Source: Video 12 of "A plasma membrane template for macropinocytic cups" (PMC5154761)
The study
The authors use live 3D microscopy of the amoeba Dictyostelium discoideum to ask how cells organise actin to form the cups that take up fluid, and how signalling molecules such as Ras and PIP3 are involved. Most of the work uses axenic laboratory strains (such as Ax2), which grow in liquid medium and have lost the RasGAP NF1.

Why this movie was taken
It shows vegetative (growing, not starved) cells of the wild-type strain NC4, which still has NF1, for comparison with an axenic strain filmed in a companion movie. Cells express LimEΔcoil, a fluorescent reporter of F-actin; brighter grey means more F-actin. No drug or stimulus is mentioned. Single panel: a deconvolved maximum intensity projection of lattice light sheet 3D stacks, in an oblique view; the red box presumably outlines the imaged volume. The clock is min:sec, 00:00 to 08:34, over 272 frames (about 1.9 s per frame). No scale bar is visible in the frames supplied.

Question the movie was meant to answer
What F-actin structures do vegetative wild-type cells make at their surface, how large are they, and how do they change over time?

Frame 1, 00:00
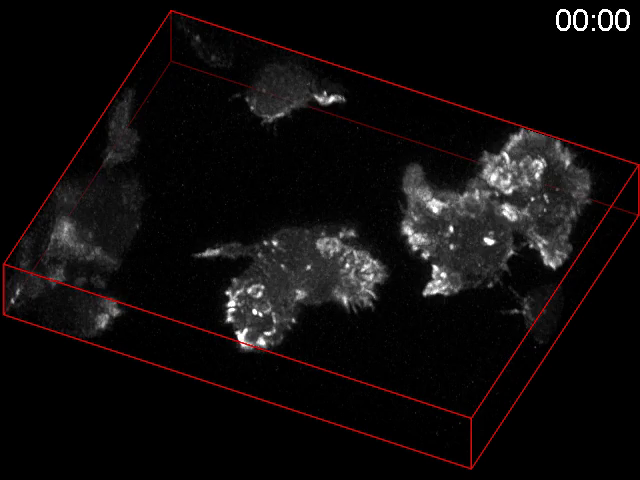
These are growing Dictyostelium amoebae, which continually assemble and dismantle Arp2/3-branched actin beneath the membrane to crawl, to engulf bacteria and to drink fluid. In axenic strains, a macropinocytic cup forms around a membrane patch rich in active Ras and PIP3; SCAR/WAVE is recruited to the patch's edge and drives a ring of actin protrusion, which rises into a cup and closes over fluid. NF1 switches Ras off, so wild-type NC4 should keep these patches, and hence its cups, small. The movie tests this by following F-actin with LimEΔcoil; Ras and PIP3 themselves are not reported.

At the start, the cells are already active and polymerise actin very unevenly. In the central cell mass, which may be one bilobed cell or two in contact, F-actin concentrates at the two ends while the middle stays sparse. One end carries small rings and curved ridges, each only a fraction of the cell's width, probably little cups or ruffles; the projection cannot exclude actin-coated vesicles inside. The other bears a dense mesh of short ridges fringed by filopodium-like spikes. Scattered puncta may be endocytic or adhesion sites. Neighbouring cells also have actin-rich protrusions, while the dimmer ones may simply express less reporter. Whether any ring closes needs later frames.

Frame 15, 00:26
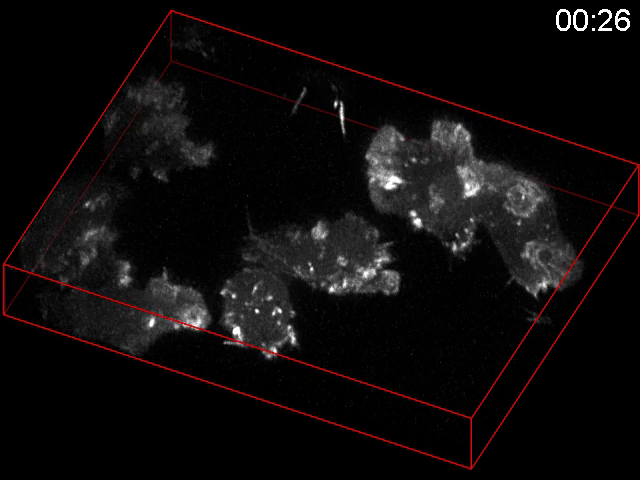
The cells rebuild their protrusive actin within seconds, and much of it goes into broad sheets used for crawling as well as small rings. In one cell of the actin-rich pair, a broad F-actin mesh lies well behind the margin at about 00:09, then travels outward into a fan by 00:22 and leaves the interior actin-poor, as an outward-moving actin wave would. By 00:26 the fan has resolved into two lobes with a sparse gap between them, probably because Arp2/3 assembly persisted locally while the network between turned over. Its partner elongates and carries a ring near each end, each a sizeable fraction of its width. One was already faintly visible at 00:22, so these may be shallow young cups, though ventral actin waves could look similar; neither has closed.

The central mass now reads as two cells, separating at an actin-poor junction; earlier contact or late division both remain possible. One briefly touches the bright pair at about 00:13 and pulls back. In the smaller cell, the rings give way by 00:06 to a bright crescent around puncta, which shrinks by 00:13, and another small ring comes and goes by 00:23; whether any sealed or collapsed is unclear. The cell at the far boundary has probably crawled out of the imaged volume, leaving two actin-rich fibres, probably retraction fibres or filopodia.

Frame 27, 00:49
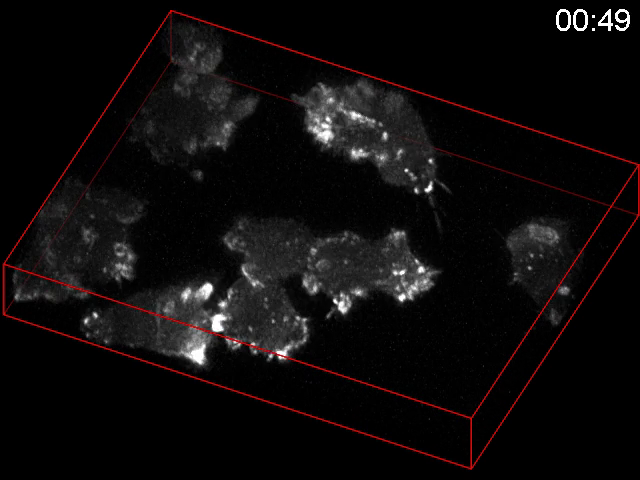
The cells re-aim their actin machinery within about 20 s, and their rings prove short-lived. In the fan-shaped cell, the two lobes fill in to one broad front by 00:30. The cell then separates from its partner, and actin assembly shifts around its edge. By 00:45 one flank carries a dense mesh of ridges while the opposite end narrows and trails spikes, probably retraction fibres, so the cell has repolarised.

The partner's two rings fill in and blur by 00:34 and are gone by 00:38, with no vesicle visibly pinching off. They may therefore be failed cups or ventral waves, though LimEΔcoil could miss a vesicle that quickly sheds its coat. A small ring at the central cell's front likewise gives way to ridges by 00:34.

The larger central body now looks like two cells, making three in that group, unless it is dividing. Below them, a cell builds a bright front toward its neighbour, still with a gap between them, and by 00:49 this front has split into two foci.

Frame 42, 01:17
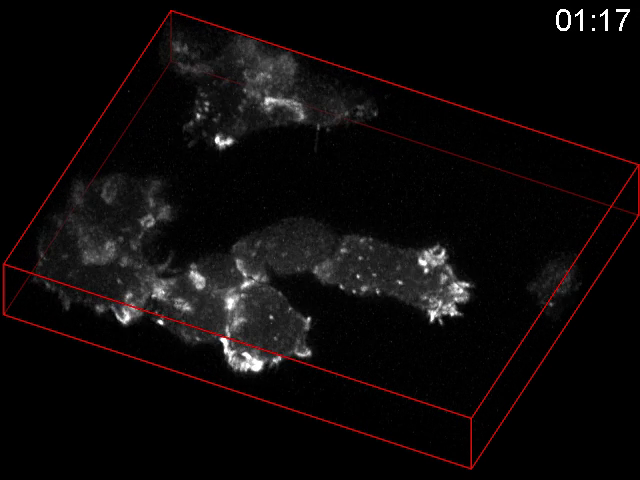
The cells now press against one another, and actin assembly concentrates where protruding fronts meet. The front below the central group reaches its neighbour at about 00:53. By 00:58 F-actin spreads broadly there, then by 01:04 narrows into a bright band along the contact. Probably both cells push with Arp2/3 networks and adhere, though overlapping cortices seen edge-on would also brighten it. By 01:17 the band has become patchy, while a bright front persists at its lower end, so the contact does not hold the actin uniformly.

A ring rises at the upper flank of the lower cell at 00:51 and surrounds a bright core by 00:53, a good candidate for a small cup, although a second, overlapping cell that becomes distinct there within seconds may own it. It widens into a loose loop by 00:55, then breaks into foci and fades by 01:04 without a visible vesicle, so closure remains unproven.

The former fan cell reaches its neighbour by 00:58, trailing fibres opposite its advance, which supports repolarisation and retraction fibres. The elongated central cell confines its spiky ruffles to one end, leaving puncta behind: a stable crawling front.

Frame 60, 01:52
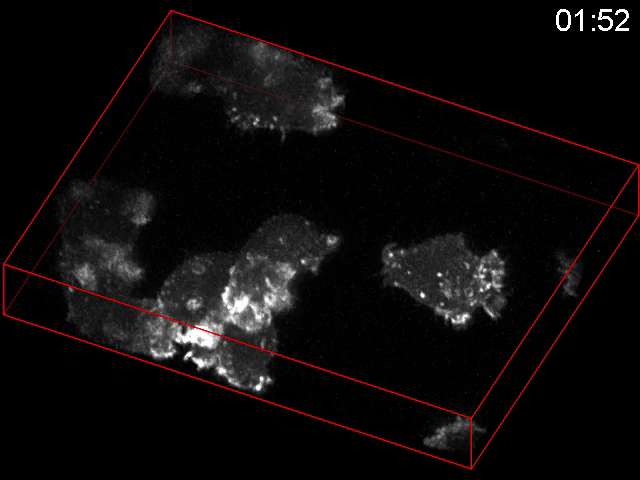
The cells break old contacts and crawl apart by confining actin assembly to opposite ends. The elongated central cell keeps its ruffled front while the rear, joined to its smooth neighbour, thins into a neck by 01:35 and separates by about 01:42; the tail then shortens and the body broadens. Traction at the front and rear contraction by myosin II probably drive this. A traction-pulled late division could look similar, but no actin-rich furrow is visible.

Its front also makes the cleanest small ring so far. A smooth ring less than a tenth of the cell's diameter appears at 01:33–01:35, is lost among ruffles, then shows at the same spot from 01:42. It stays put as the margin advances past it, and fades by about 01:54. A tiny macropinosome losing its coat would fit, as would a small cup or an actin ring fixed to the substrate.

The smooth neighbour appears to polarise the other way: F-actin builds at its opposite end from about 01:35 and by 01:52 forms a broad, ridged front overlapping the cells below, though their overlap makes ownership uncertain.

The contact band sharpens again at 01:23 and lasts until about 01:40. The cell beside it carries two compact patches at 01:29, one ring-like, which become ragged ridges by 01:35. These could be small cups collapsing; no closure is visible.

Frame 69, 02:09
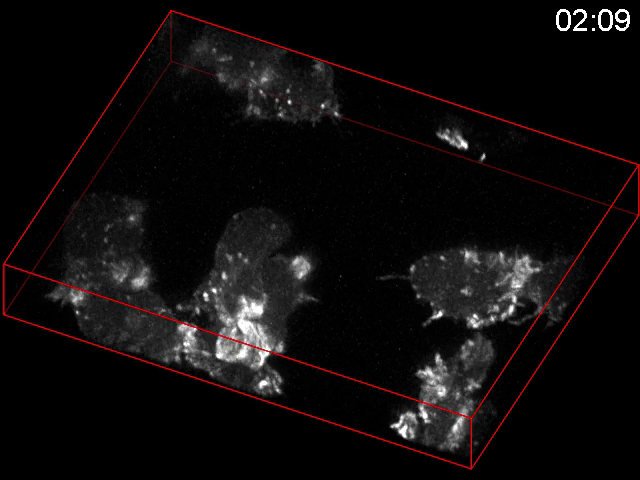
The cells turn compact fronts into larger, actin-edged structures, then dismantle them within seconds. In the central group, the smooth cell's dense front loosens into a mesh by 01:57. By 02:01 F-actin outlines an actin-poor area about half a cell wide, while a second front bulges from the flank. That flank front sharpens into a crescent by 02:05, but by 02:09 only a knob and a thin spike remain. Arp2/3 assembly probably moved outward and left depolymerising actin behind. The large outline could be a wide cup or ventral wave, but overlapping cells could also produce it; its upper part fades without visible closure. Below it, F-actin persists as folded ridges against the neighbours.

The separated crawling cell advances front-first to meet a dim cell by about 02:05, trailing a rear fibre, probably a retraction fibre. Another cell enters the volume with spiky ruffles, and by 02:09 a small folded, cup-like protrusion lies beside it. The far cell's ruffle extends until 01:57, then shrinks, leaving puncta and short spikes.

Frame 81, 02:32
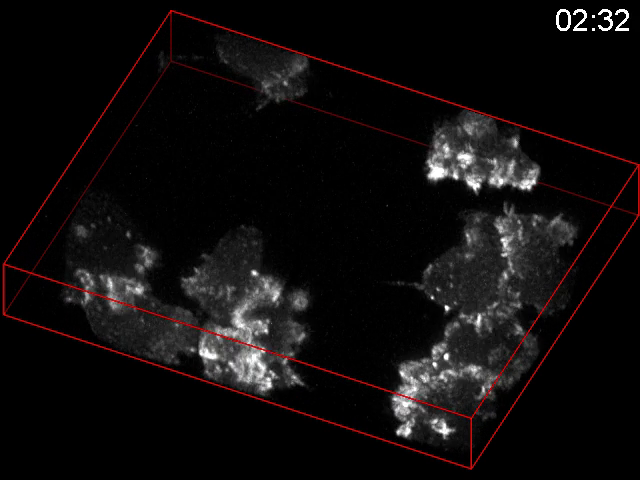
The cells keep crawling into contact, and their F-actin gathers into broad fronts and narrow bands rather than closing rings. The actin patch at the far boundary proves to be the front of an arriving cell: it widens from 02:13, and by 02:32 a dense ruffled margin advances ahead of a dimmer body, as expected if Arp2/3 assembly leads migration.

The spiky crawling cell fans out sideways until about 02:20. Its ruffles then condense into a ragged line against its dim neighbour, probably a contact band, though a ventral wave could look similar. Its rear keeps the thin fibre, while puncta there brighten and fade within seconds; in other work, such bursts accompany clathrin-mediated endocytosis. The cell below touches it by about 02:13, then spreads.

In the central group, the flank front regrows by 02:13, so its collapse was temporary. A curved ridge then links it to the lower mass and persists to 02:32, either a fold or a cell border. No cup visibly seals.

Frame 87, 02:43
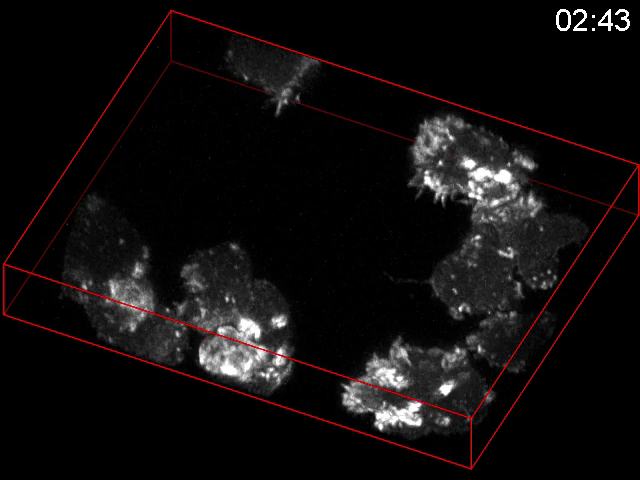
The cells withdraw F-actin from some contacts and reinvest it in advancing fronts, showing that touching a neighbour does not by itself sustain assembly. The arriving cell's front meets the crawling pair by about 02:35, and intense foci form there. By 02:43 a ruffled fringe overlaps the neighbours and spikes line its free flank. Meanwhile the ragged line within that pair fragments and is nearly gone by 02:39, although the two still touch.

The lower cell pulls away from its neighbour behind a broad ruffled front. A curved, cup-like ridge rises there at 02:39 but merges into other ruffles by 02:41. A compact focus that brightens farther back could be a small internalising cup or a dorsal fold.

In the central group, the linking ridge fades by 02:41 and the ragged flank smooths, favouring a transient fold or contact-associated actin over a stable border. The lower mass condenses into a rounded, actin-rimmed mesh, perhaps a broad cup, a ventral wave or a compacted cell; it has not visibly closed.

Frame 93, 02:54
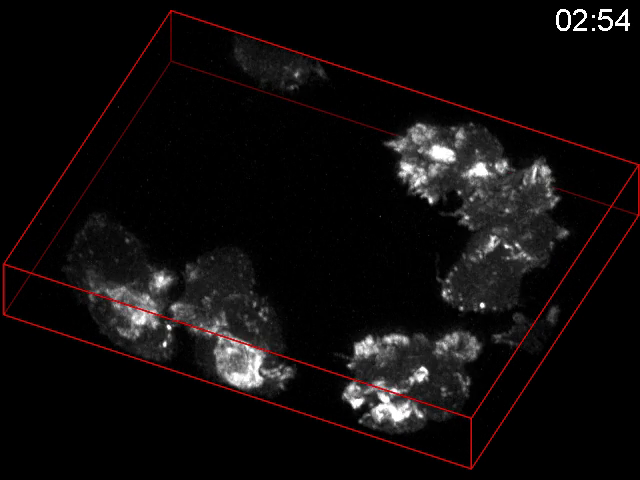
The cells keep assembling F-actin in short bursts, and the most cup-like structures are now contracting. In the central group, the rounded mesh, still about half a cell wide, narrows, and from 02:51 it resolves into a bright rim around a dimmer centre. That fits a macropinocytic cup drawing in better than a spreading ventral wave, but the opening has not visibly sealed. In the lower cell, an internal focus opens into a tiny, bright ring at 02:52 that is still ring-like at 02:54, perhaps a small cup or coated vesicle; a lobed ruffle grows on its flank.

The crawling cell and its neighbour rebuild their contact line, which sharpens into a continuous arc by 02:51 and breaks up by 02:54. Its earlier loss was therefore temporary, as if contact permits pulses of assembly. The crawler's rear fibre shortens while bright puncta flare nearby, possibly endocytic sites. Above this pair, fronts build on opposite flanks of the overlapping cells by 02:52, but an intense focus still sits on their shared interface, so they may only be starting to repolarise apart; which cell owns each front is uncertain.

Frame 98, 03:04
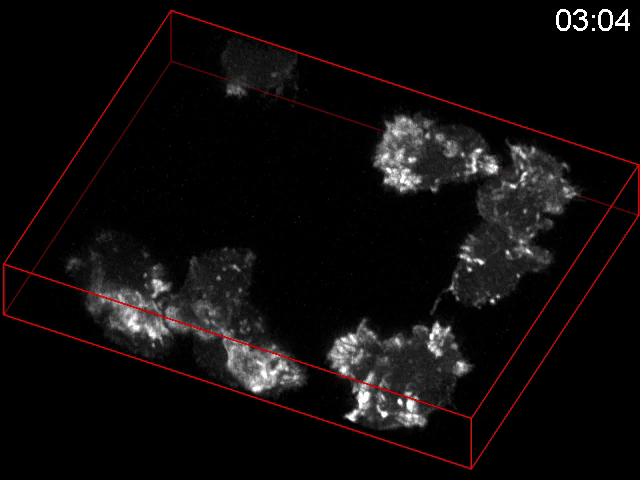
The overlapping cells complete their repolarisation apart: the arriving cell now builds its dense ruffled front on the side away from its neighbour, whose own ruffles lie on the opposite flank. The focus on their interface fades and a narrow gap opens between them by 03:04, supporting the earlier guess. The arriving cell keeps an actin-bright tip beside the gap, perhaps a contracting rear or a residual protrusion.

In the central group, the rim blurs from about 03:00 and becomes a broad mesh extending toward the flank by 03:04. This weakens my reading of a cup drawing in; a collapsing cup or spreading ventral wave fits better, and no vesicle is visible. The lower cell's tiny internal ring does contract: it condenses into a compact patch by 02:58 and is gone by 03:04, as a small cup closing and losing its coat would, though a collapsing ventral patch could look the same.

At the crawling pair's contact, a small loop broadens by 02:58, then gives way to short bars, so actin there again comes in pulses. The crawler keeps a row of puncta along its rear, where a longer fibre appears at 03:04, either a retraction fibre or a filopodium. In the lower cell, a flank ruffle forms a small ring by 03:02, then a rosette of ridges, without visible closure.

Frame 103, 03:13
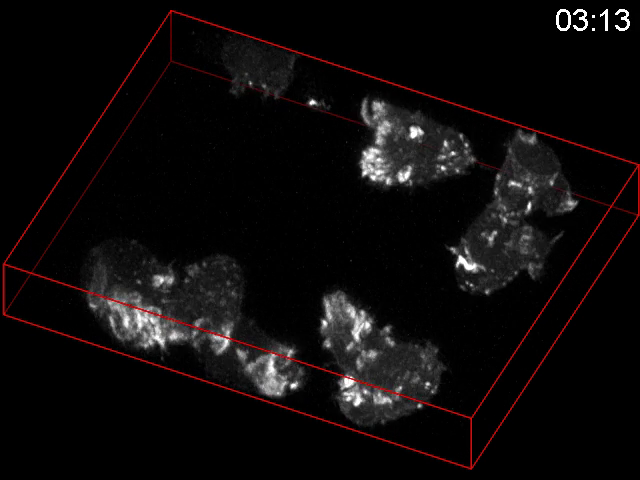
The cells are consolidating scattered ruffles into fewer fronts, as expected if protrusions compete for Arp2/3 activators such as SCAR/WAVE. In the lower cell, the rosette elongates into a broad, ridged lobe by 03:13, while a bright ruffle on another flank condenses to a spot by 03:08 and then disappears. The actin-poor side rounds up, so the cell is turning toward the surviving fronts.

The arriving cell loses the bright knob at its tapering end, leaving puncta, which favours a rear over a second front. The gap to its neighbour widens, and its own front splits into two lobes; the curved rim on one could be a small cup or simply a fold.

The crawler's rear fibre fades by 03:08, leaving only a speck at 03:10, so it probably retracted or snapped. Short bars on the crawler's flank merge into an intense, curved ridge by 03:13, suggesting concentrated assembly or an infolding ruffle. No cup visibly seals, and the central mesh narrows again into a rounded form, so a recurring cup remains possible.

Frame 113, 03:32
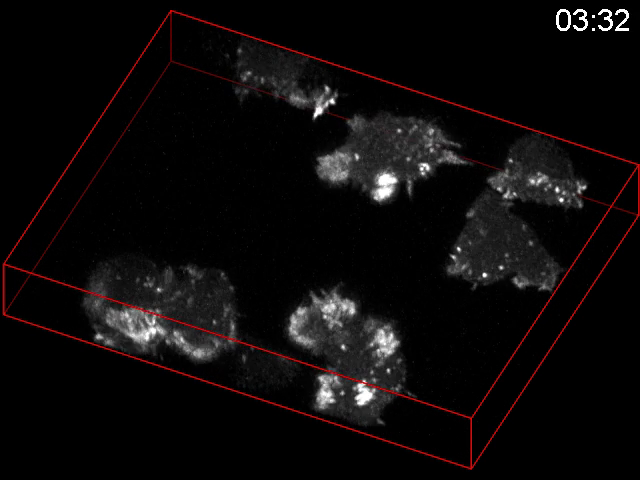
The cells dismantle one set of actin fronts and build others within seconds, and the compact rosettes again reopen or fade. The lower cell's ridged lobe breaks up by 03:17. A small rosette rounds up at its shoulder by 03:19, condenses by 03:23, then loosens into ridges, arguing against a sealed cup. Its spiky tip meanwhile widens into a curved, actin-rimmed lobe by 03:32, either a broad cup or a ruffled pseudopod.

The rounded mesh beside the central group thins to a bar by 03:17 and is gone by 03:32, leaving a dim body. Disassembly is likely, though the front may have left the volume. The smooth cell grows a curved rim instead.

The arriving cell replaces its two-lobed front with one focus by 03:23, then forms a rounded knob and paired bright foci, possibly the walls of a small cup; spikes trail opposite.

The crawler loses its bright ridge and spreads into an actin-poor wedge, joined to its neighbour by a thinning neck, so they are probably pulling apart.

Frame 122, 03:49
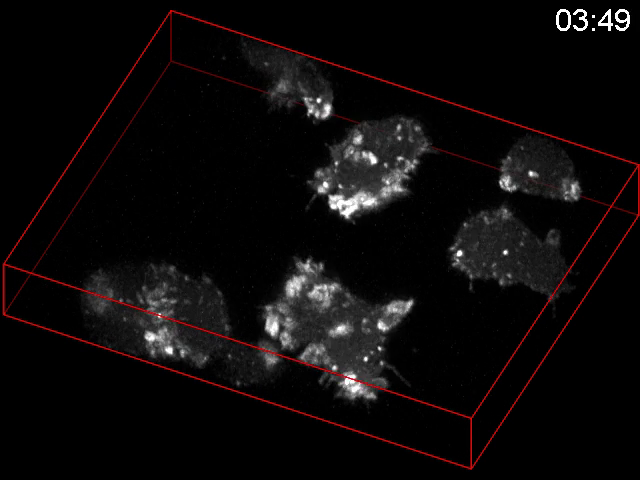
The cells break up or withdraw several fronts within seconds and concentrate F-actin in others. The arriving cell stretches its knob into a long, actin-edged projection by 03:36, thins it to a strand by 03:44 and leaves only spikes by 03:48. This looks like an abandoned pseudopod. Its paired foci grow into a broad, ridged front as the body rounds up, so my small-cup reading now looks unlikely.

The lower cell fills the notch between its lobes by 03:40, then splits its rim into separate ruffles and extends a pointed protrusion from one flank. Two actin patches lie inside its outline by 03:44; a single patch remains by 03:48, with a tiny ring nearby. These could be coated macropinosomes or small cups seen from above, but ventral patches fit too, and no sealing is visible.

The crawler's neck parts by about 03:38, confirming separation. It keeps mainly puncta, while its neighbour shifts contact-side F-actin into two corner foci. The central group's broad ridges shrink to scattered foci.

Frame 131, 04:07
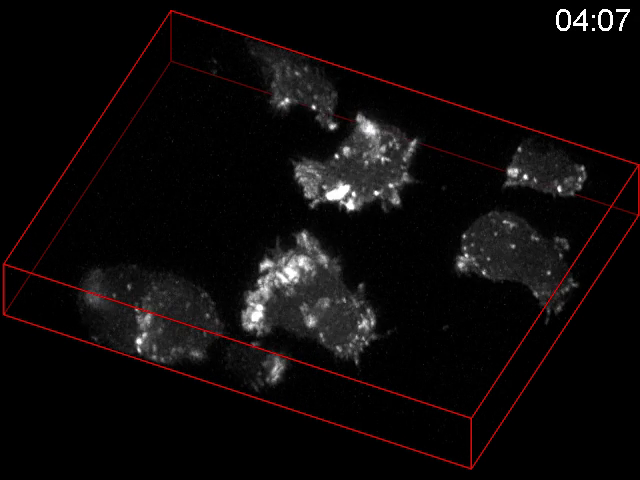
The lower cell resolves its competing protrusions into one dominant front, the clearest repolarisation so far. It withdraws the pointed protrusion to a stub by 03:55, as the bright front at that end fades, and its scattered ruffles gather on the opposite side. By 03:59 they loosely encircle an actin-poor area, which opens on its inner side by 04:03, leaving a thick, ruffled crescent by 04:07. The margin itself pushes outward throughout, so a protruding front that depolymerises behind its edge explains the crescent; an outward-moving ventral wave or a shallow cup that failed to close would also fit. The internal patches became parallel ridges by 03:51, so folds or ventral patches now look likelier than macropinosomes. A dim patch still lies near the waist, and the rounded rear keeps mostly puncta.

The arriving cell does the reverse: its broad front fragments by 03:59, a second patch flares on the opposite side by 04:01, and it ends multipolar, with a ridged lobe and an intense compact focus.

In the central group, scattered foci align into a thin line, probably a cell border. The dim cell below builds a front facing the lower cell.

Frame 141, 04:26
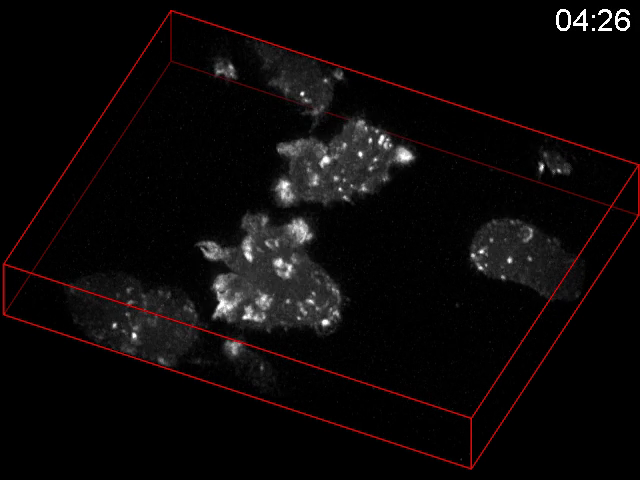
The lower cell carries its actin crescent outward, then loses the single front. Its ruffles narrow to a fringe at the margin by 04:16, leaving the interior actin-poor. The margin advances with them, so ordinary leading-edge protrusion with disassembly behind it explains this at least as well as a travelling actin wave, while a failed cup becomes less likely. A broad mesh fills back in by 04:20, and by 04:26 it has split into separate knobs, one on a thin stalk with a forked, cup-like tip, so the dominance of the front at 04:07 was brief. A bright bar at the mesh's rear condenses into a small ring by 04:26, either a cup seen from above or a ventral patch.

The crawler keeps a tiny ring at one site for unusually long here: it forms at 04:10, almost fades at 04:14, brightens again at 04:16, fills to a patch by 04:20 and opens wider by 04:26. It could be a small cup, a coated vesicle or a ventral patch that keeps re-firing, but no closure is visible.

The arriving cell fills its notch by 04:16, then reduces its ruffled fronts to knobs and puncta. The dim cell below moves its front to the opposite side, via a two-ended state at 04:20. In the central group the thin line breaks into puncta, weakening my border reading.

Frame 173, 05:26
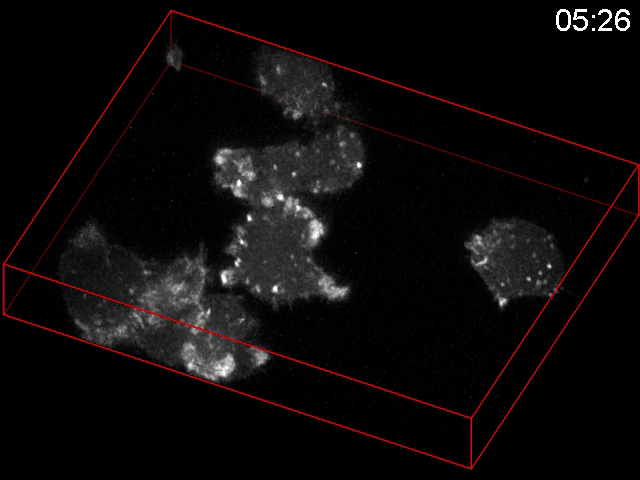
The arriving cell resolves its competing protrusions into one front and pushes it against the lower cell. Its actin knobs border an actin-poor area at 04:35 and narrow into a bright tip touching the lower cell by 04:46. A second bright patch flares at its opposite end until about 04:56, then fades, and the contact-side front rebuilds as a meshed lobe by 05:05. By 05:26 the cell is elongated, with this mesh at one end and puncta at the rounded rear.

The lower cell loses its forked, cup-like protrusion by 04:35 without visible closure. Its interior becomes actin-poor while foci line its edge, including a changing row along the contact. A spiky protrusion on the opposite side broadens after 05:17, so contact has not captured all its Arp2/3 activity.

The crawler's ring widens as it dims and is gone by about 04:35, more like a patch spreading out than a cup drawing shut, so uptake is unproven; another small loop appears at 05:05 near the end that later ruffles.

Beside the central group, an entering cell, possibly the dim cell returning, spreads a dense mesh from 04:56. By 05:26 F-actin forms a broad horseshoe there: an open cup, a ventral wave or overlapping ruffles.

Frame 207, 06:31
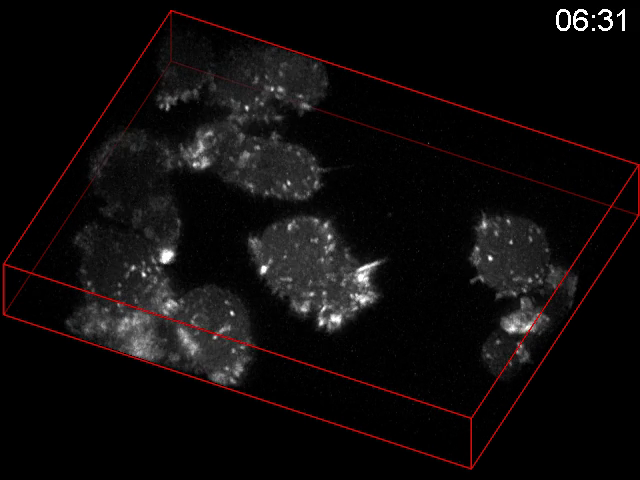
The lower cell repolarises away from its neighbour. By 05:38 it has lost most of the F-actin along their contact, and by 06:20 the two have separated. Its opposite protrusion broadens as the notch beside it fills, and by 06:31 ruffles and a long spike crown that side, consistent with Arp2/3 assembly shifting to one dominant front. Within its outline, scattered foci condense into a short bar at 05:59, open into a rosette by 06:10, split into bright patches by 06:20 and vanish by 06:31. A small dorsal cup or a ventral patch would fit; no internalised vesicle is evident.

The arriving cell keeps its front at the other end and trails a lengthening fibre, probably a retraction fibre. In the central group, the horseshoe breaks into ridges and fades without visible closure. A dim cell moves out of the group, leaving an intense focus at its trailing end, perhaps contact-associated actin. The crawler loses its ruffles as newcomers arrive beside it and a dense actin patch forms among them by 06:31.

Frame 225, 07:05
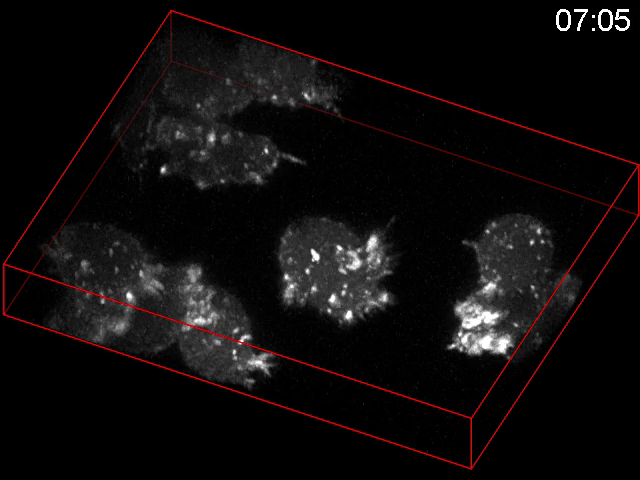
The lower cell loses its single dominant front and becomes multipolar, so its repolarisation was again brief. Its ruffles split into separate lobes by 06:42, spread along a spiky margin by 06:54 and dim by 06:59 as the cell rounds up. By 07:05 a looped ridge appears behind the former front. It could be a small dorsal cup or a ventral patch; it has not visibly closed. Numerous interior puncta may be endocytic sites.

The crawler's side behaves oppositely. The dense patch shrinks at 06:37, then from 06:48 regrows just below the crawler. By 07:05 it is a broad, intensely folded front. The outlines of the crawler and the newcomers overlap there, so any of them could own it; a dim body behind the front makes a newcomer at least as likely as the crawler.

The dim departing cell draws into a thin tail, loses its intense focus by 06:48 and withdraws the tail by 06:59, which supports a rear adhesion released by traction and contraction. The arriving cell's front thins to patches while its rear fibre lasts, then shortens. A cell in the group below becomes two-ended, with a mesh at one end and a spiky protrusion opposite.

